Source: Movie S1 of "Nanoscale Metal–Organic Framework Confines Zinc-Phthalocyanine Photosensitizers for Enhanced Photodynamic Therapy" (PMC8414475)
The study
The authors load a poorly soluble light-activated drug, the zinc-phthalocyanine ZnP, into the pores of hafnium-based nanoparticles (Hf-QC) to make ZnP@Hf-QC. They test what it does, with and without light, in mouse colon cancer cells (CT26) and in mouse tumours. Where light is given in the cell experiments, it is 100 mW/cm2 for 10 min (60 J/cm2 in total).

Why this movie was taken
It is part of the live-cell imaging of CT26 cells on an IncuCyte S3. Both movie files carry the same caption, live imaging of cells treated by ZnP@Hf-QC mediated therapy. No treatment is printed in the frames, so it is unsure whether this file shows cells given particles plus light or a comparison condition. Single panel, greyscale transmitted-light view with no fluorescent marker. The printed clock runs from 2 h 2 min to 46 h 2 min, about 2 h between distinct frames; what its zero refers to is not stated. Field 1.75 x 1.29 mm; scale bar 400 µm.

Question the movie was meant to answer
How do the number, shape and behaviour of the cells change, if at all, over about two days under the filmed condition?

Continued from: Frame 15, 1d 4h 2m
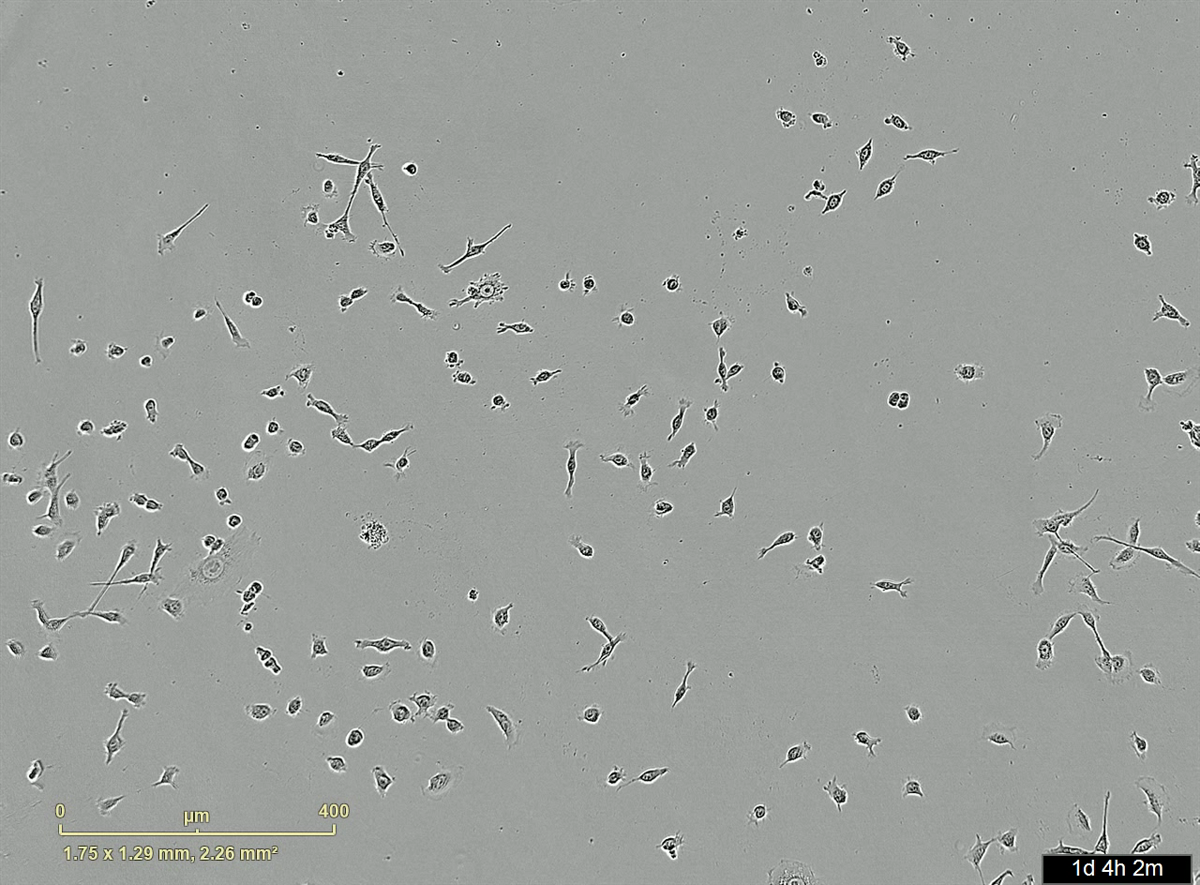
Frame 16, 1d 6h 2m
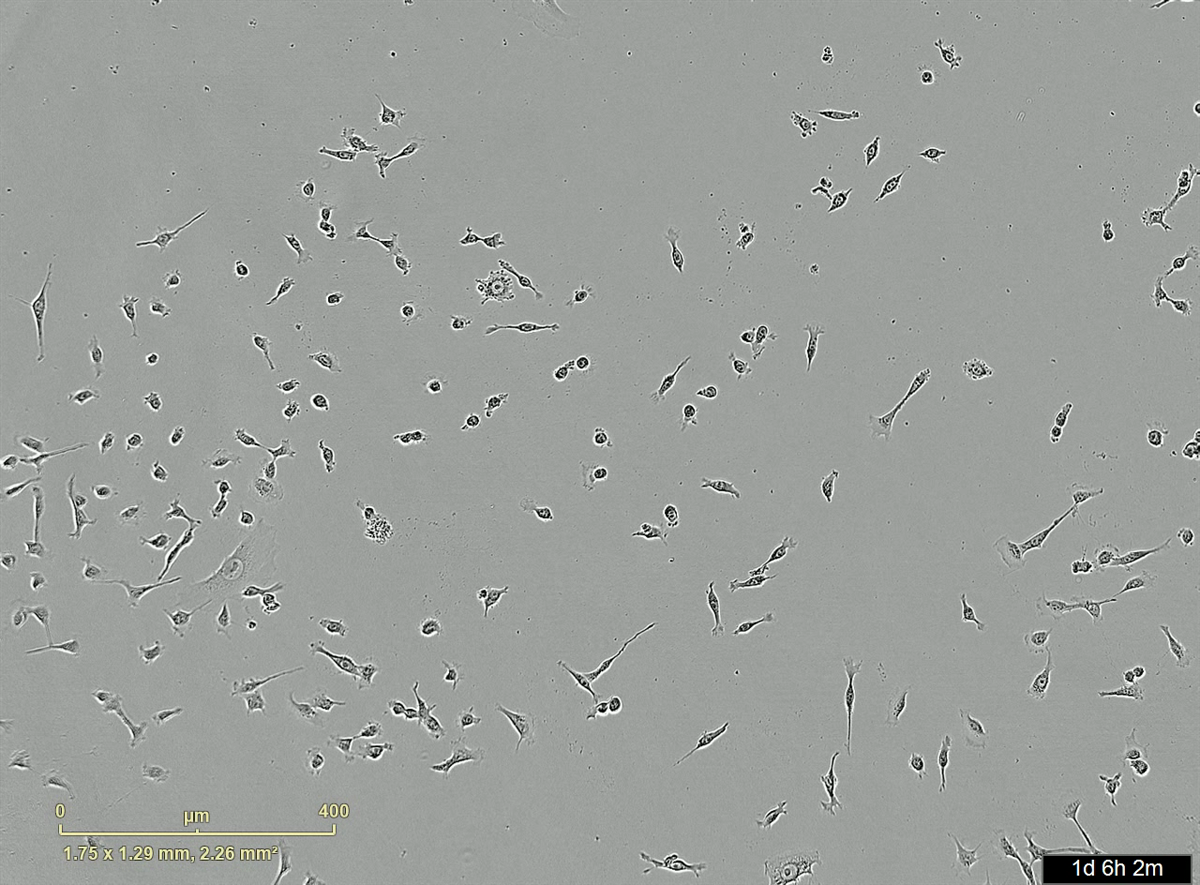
The CT26 population keeps dividing and moving, while the dead giant cell leaves no sign of a spreading killing effect. Its beaded cluster has not respread in two hours, which strengthens apoptosis over temporary rounding. A small cell with a thin lamella now touches the debris. It is probably a living neighbour, since apoptotic bodies would not be expected to spread, but its origin cannot be traced.

The tight doublet right of centre has become two elongated cells joined end to end, so the presumed daughters are rebuilding adhesions and polarising in opposite directions. In the lower centre, one compact cell is replaced by an adjoining pair, probably a fresh division, beside two spindles, one with a greatly lengthened process.

The other large flat cell now stretches a broad sheet one way and a tapered tail the other. It is therefore not static as I described at 26 h, though it could still be polyploid. Upper-left cells shorten and disperse, showing that their long crossing shapes were transient.

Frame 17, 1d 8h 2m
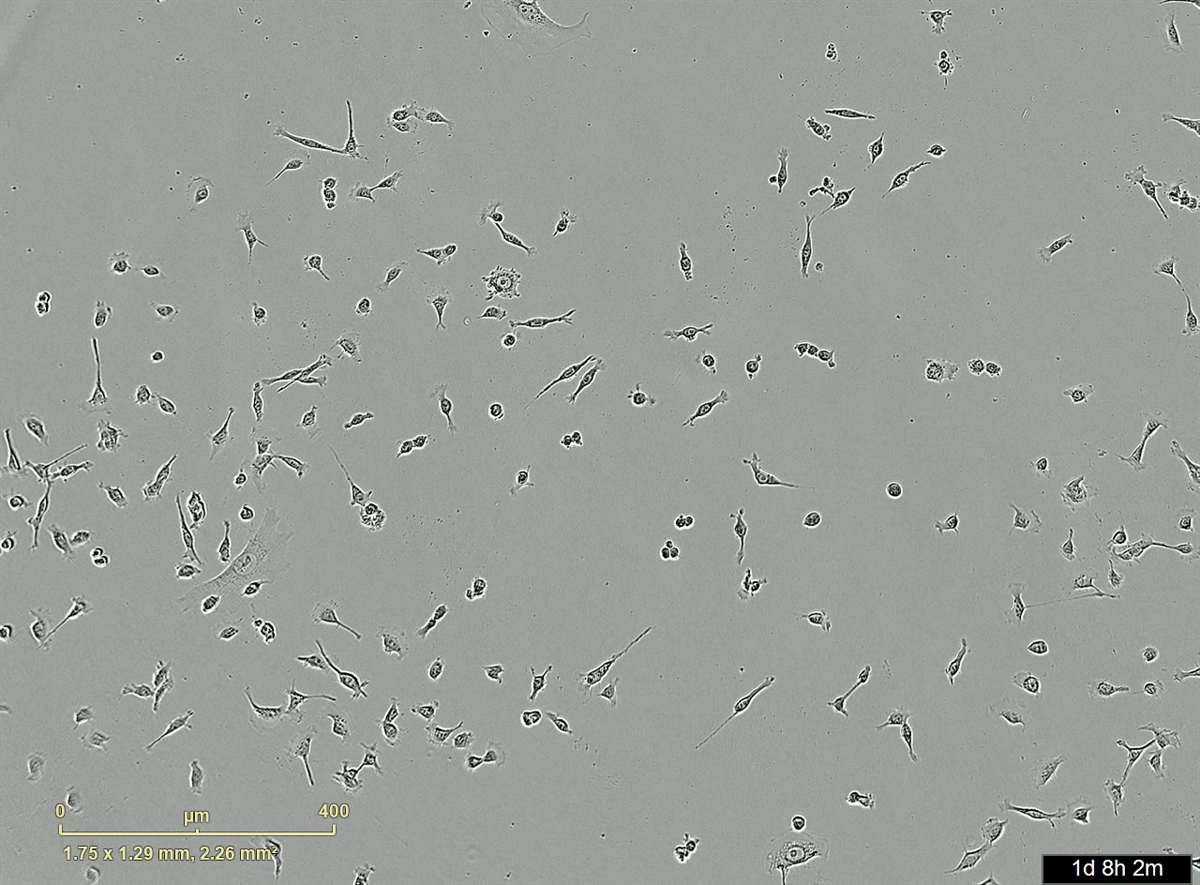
CT26 cells are still entering and completing division. In the centre, two neighbouring cells have probably divided: a tight doublet and a cluster of three rounded bodies now lie near them. Three bodies could mean tripolar mitosis, which extra centrosomes can cause in tumour cells. However, two are matched and the third is smaller, and one of the cells seen there at 30 h already carried a small rounded body, so a normal pair touching that body is more likely. Nearby, a broad triangular cell has rounded up, possibly entering mitosis. It is pressed against the small dark body that has lain there unchanged since 2 h, so its lobed outline does not show cleavage.

Motility remains strong. One lower-centre spindle keeps its very long process while its granular body shifts about 25 µm; another crawls forward, drawing out a thin tail.

The giant cell's remains are more compact, with a rounded body among them and a long-tailed cell alongside. Living neighbours may be sorting or engulfing debris, but that cannot be resolved. Another very large, flat cell enters from the upper edge, so unusually large cells are not rare, and they can migrate.

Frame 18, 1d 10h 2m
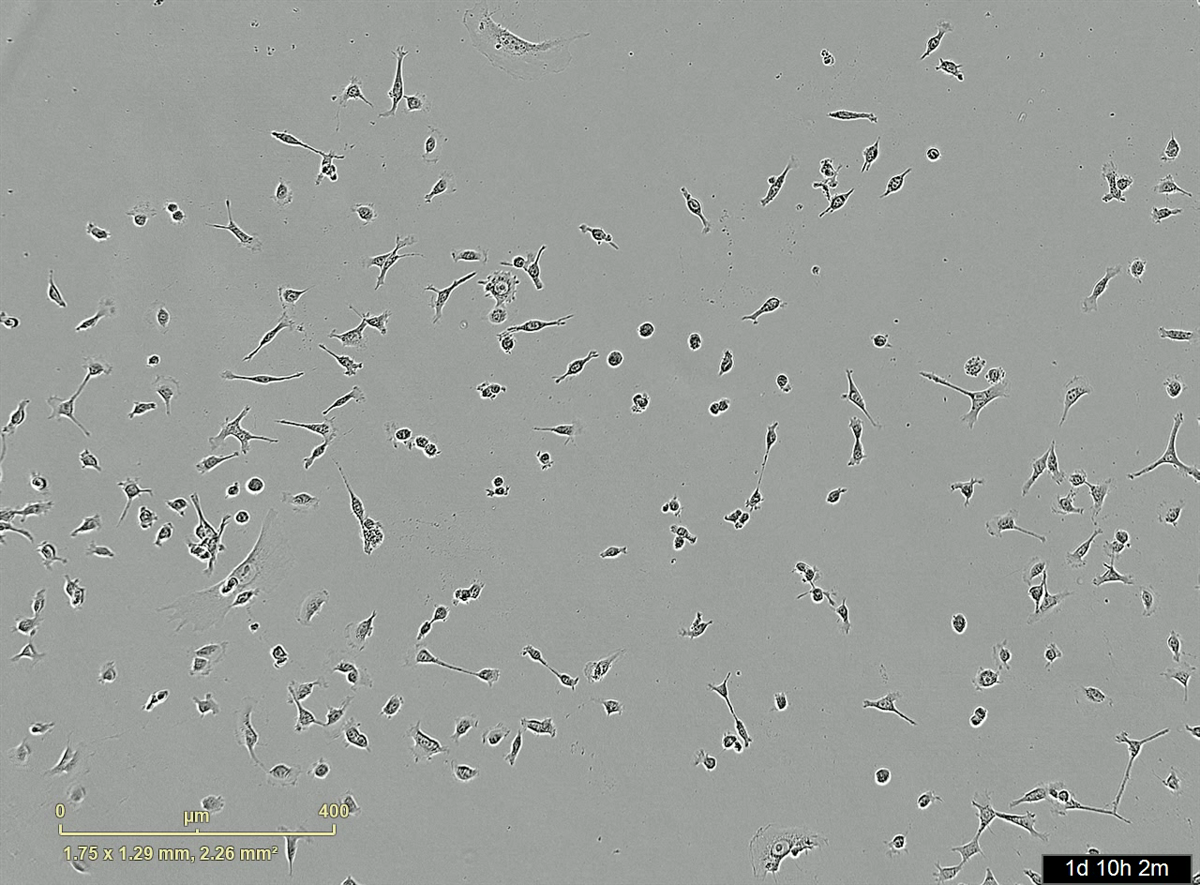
The CT26 population is still expanding, now to roughly 200 cells and cell-sized bodies, about two doublings since 2 h, though edge traffic and touching cells make this approximate. New smooth spheres, including two near the centre, suggest further mitotic entry, while elongated neighbours keep crawling.

The largest flat cell at lower left remodels its polarity: its far sheet narrows while the opposite end, formerly the tapered tail, spreads into a broad, fingered edge. Actin assembly and new adhesions are probably increasing there as the other end contracts, so it remains active, whatever its ploidy. The large cell at the upper edge has likewise moved further into view behind a broad lamella.

The giant cell's remains lengthen and shift slightly, still joined to the long-tailed cell, which may be pulling on them; engulfment remains unproven. Of the two central clusters, one stays a compact doublet while in the other a cell puts out a process at each end. That looks like daughters respreading and gives no support to tripolar division. No widespread killing has appeared.

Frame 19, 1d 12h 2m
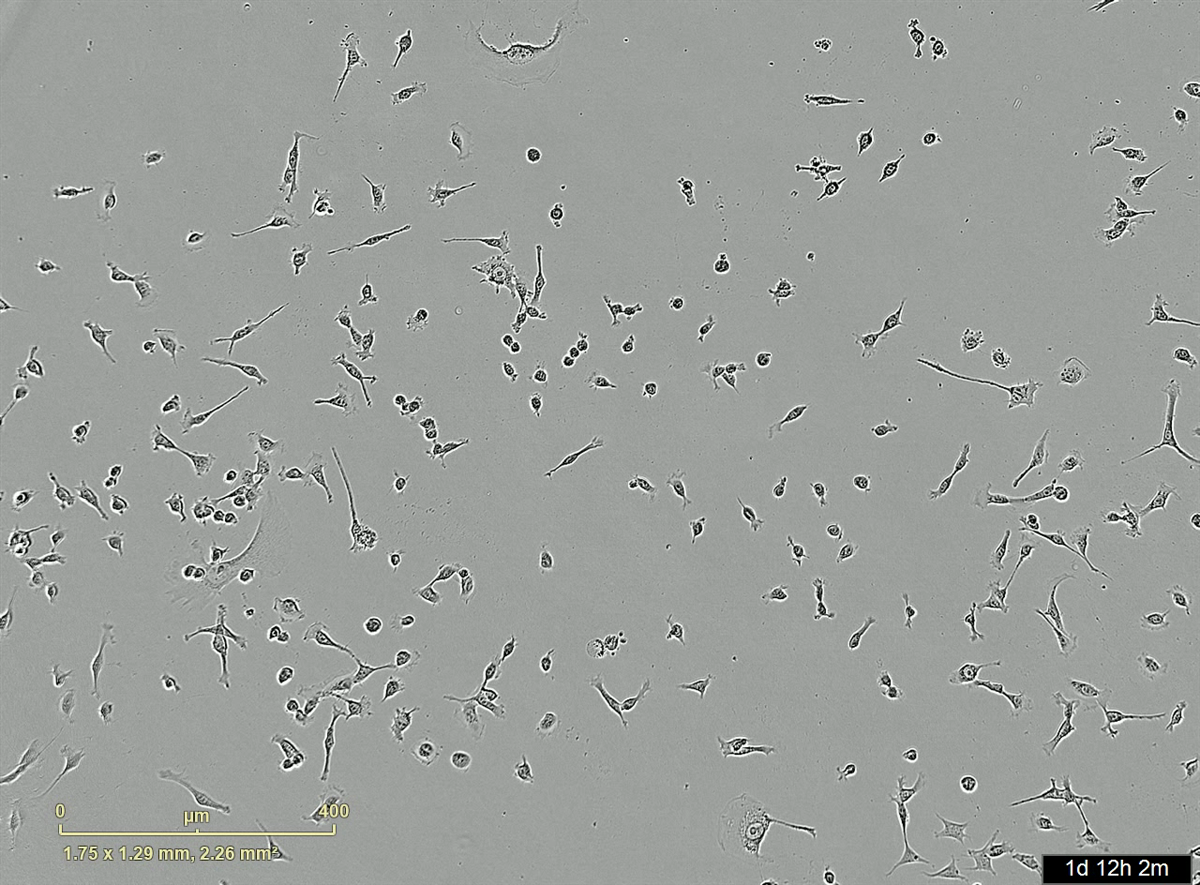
The CT26 culture is still cycling and migrating, but another isolated cell has probably died. In the lower centre, a spread granular cell gives way within two hours to a pale, swollen body beside ragged, beaded ones. This suggests blebbing with loss of membrane integrity; a mitotic cell would round smoothly. Neighbours stay spread, so there is still no spreading loss.

Elsewhere, tight pairs and short rows of compact bodies, several near recently rounded cells, fit continuing division.

Large cells also keep reorganising. The one at the upper edge, which seems to hold several nuclei, now forms a crescent, its rear concave and a lamella ahead, much like the giant cell before it died; that shape alone need not predict death. Another, at the lower edge, moves about 30 µm away from a newly drawn-out tail and carries one very large nucleus with a prominent nucleolus, as a polyploid cell might. The lower-left flat cell withdraws the fingered end it had just spread, so that polarity was transient.

The long-tailed cell now lies against the giant's debris, its tail greatly stretched; uptake remains possible but unproven.

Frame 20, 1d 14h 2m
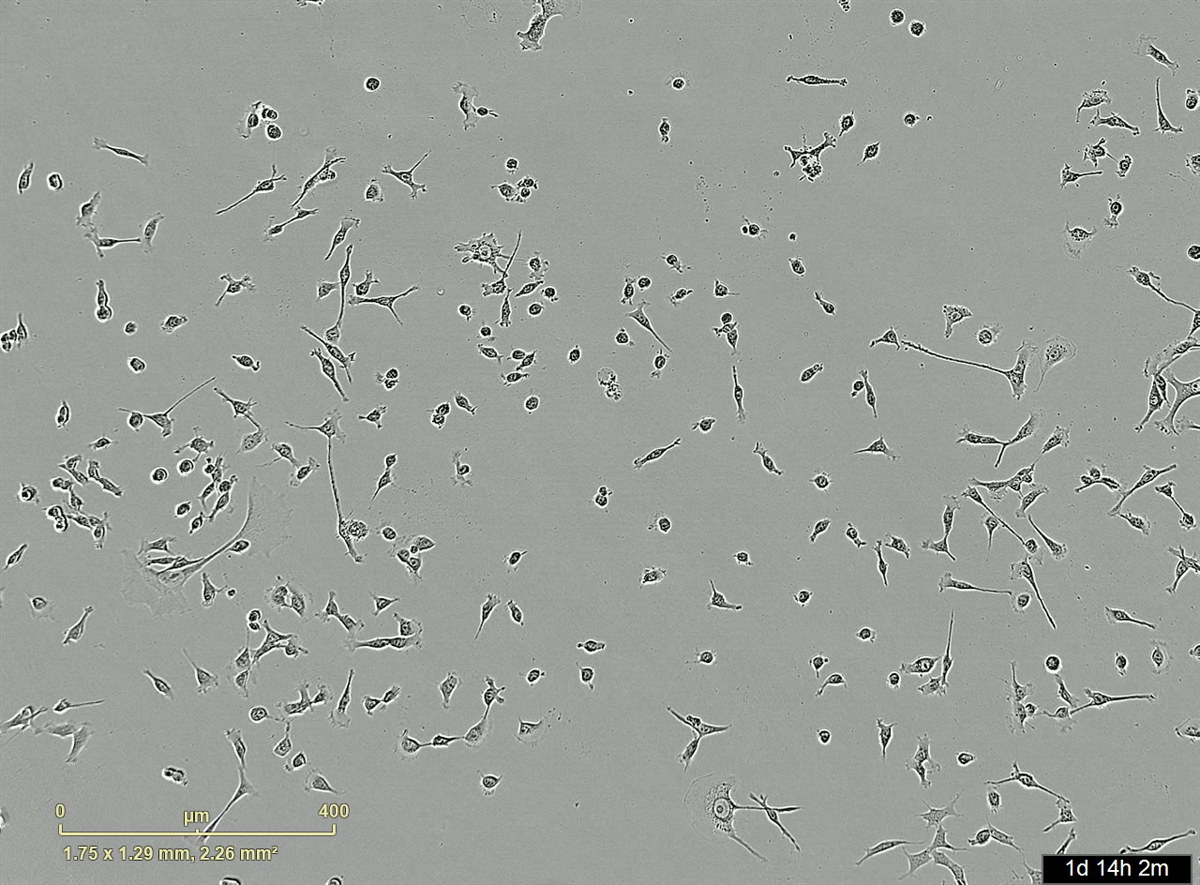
CT26 growth continues, with roughly 270 bodies now present and most cells attached. Near the top, right of centre, two neighbouring cells withdraw their projections and become smooth spheres, probably entering mitosis together. Compact cells beside the largest flat cell at lower left are replaced by spindles, consistent with respreading after division.

That flat cell now spreads broad lamellae at both ends, joined by a narrow body: opposing adhesions are probably stretching it between them. The withdrawal I described at 36 h was therefore brief.

Beside the giant's remains, the long process now reaches a spread cell at its far end, while a tapered body extends past the debris. A neighbour may have contacted it, or the cell body may have moved along it. The debris stays granular and distinct, so uptake remains unproven.

The swollen, beaded pair in the lower centre is gone, and a very similar pale-and-beaded pair now lies about 350 µm away in the centre. It is probably the same corpse, detached and drifting, because dead cells lose their adhesions; a second death cannot be excluded. The upper-edge crescent is replaced by a narrower, ragged body, partly out of view because the field has shifted, so its retraction is real but its departure is not shown. Neither suggests widespread killing.

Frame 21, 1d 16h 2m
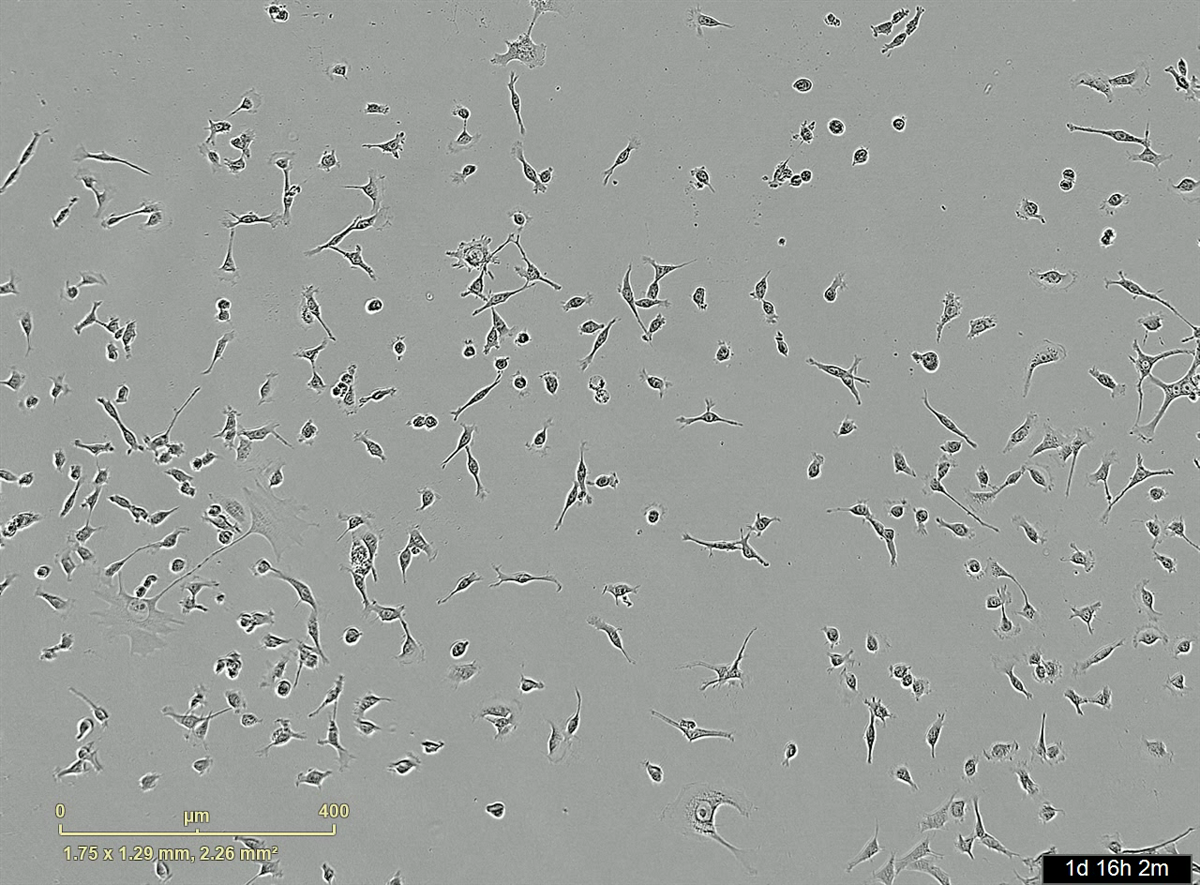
CT26 cells are still completing mitosis: the two smooth spheres near the top are replaced by a cluster of about four elongated cells, presumably two daughter pairs already respreading. New tight doublets elsewhere and a count near 290 bodies fit continued growth.

The largest flat cell at lower left is pulled further apart. Its two spiky-edged lamellae stay anchored while the body between them thins to a long, straight strand. A nucleus is clear in the lower part but uncertain in the upper, so this looks like opposing traction, not normal cytokinesis; it could still tear the cell in two.

Beside the giant's remains, the very long process has been withdrawn. The debris has moved about 40 µm and now lies among spread cells, so living neighbours are probably dragging it; uptake is still unproven. The pale-and-beaded pair in the centre has not moved or respread, as expected of a dead cell.

The ragged cell at the upper edge now shows a fringed lamella on a narrow neck, so it had neither died nor left. No killing wave appears.

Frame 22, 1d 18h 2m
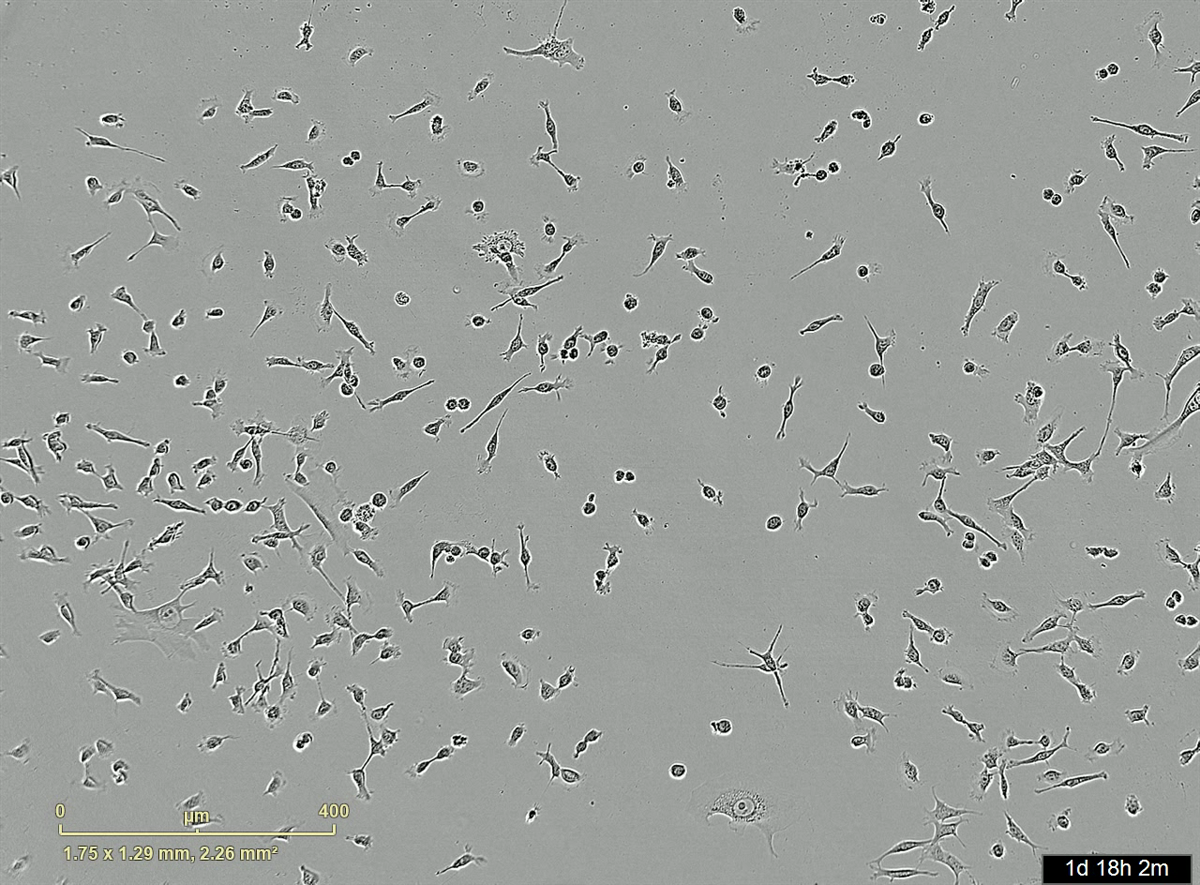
The CT26 population is still growing, now to roughly 330 cells and cell-sized bodies. New tight doublets near the centre and toward the right, and a row of compact cells at the left, fit ongoing cytokinesis. The presumed daughters near the top still lie close together, partly beyond the field's edge, so whether they have begun crawling apart cannot be judged.

The largest flat cell at lower left no longer shows its connecting strand. The nucleated part remains spread, while the former upper lamella is reduced to a narrow, tapered sheet. Opposing traction has probably torn the cell, leaving an anucleate fragment, but a strand too thin to see or a second cell cannot be excluded.

The large cell near the lower edge hardly travels, less than 20 µm once the field's own shift is allowed for. It redraws its outline instead: it gives up one trailing horn, shortens the other and spreads lamella where its concave rear had been, so it is changing polarity. The giant's granular remains now sit among three small rounded cells and still have not respread. The pale-and-beaded pair has left its place in the centre, and a beaded cluster beside a nearby spread cell is probably those remains displaced, though another isolated death is possible; neighbours stay attached and protrusive.

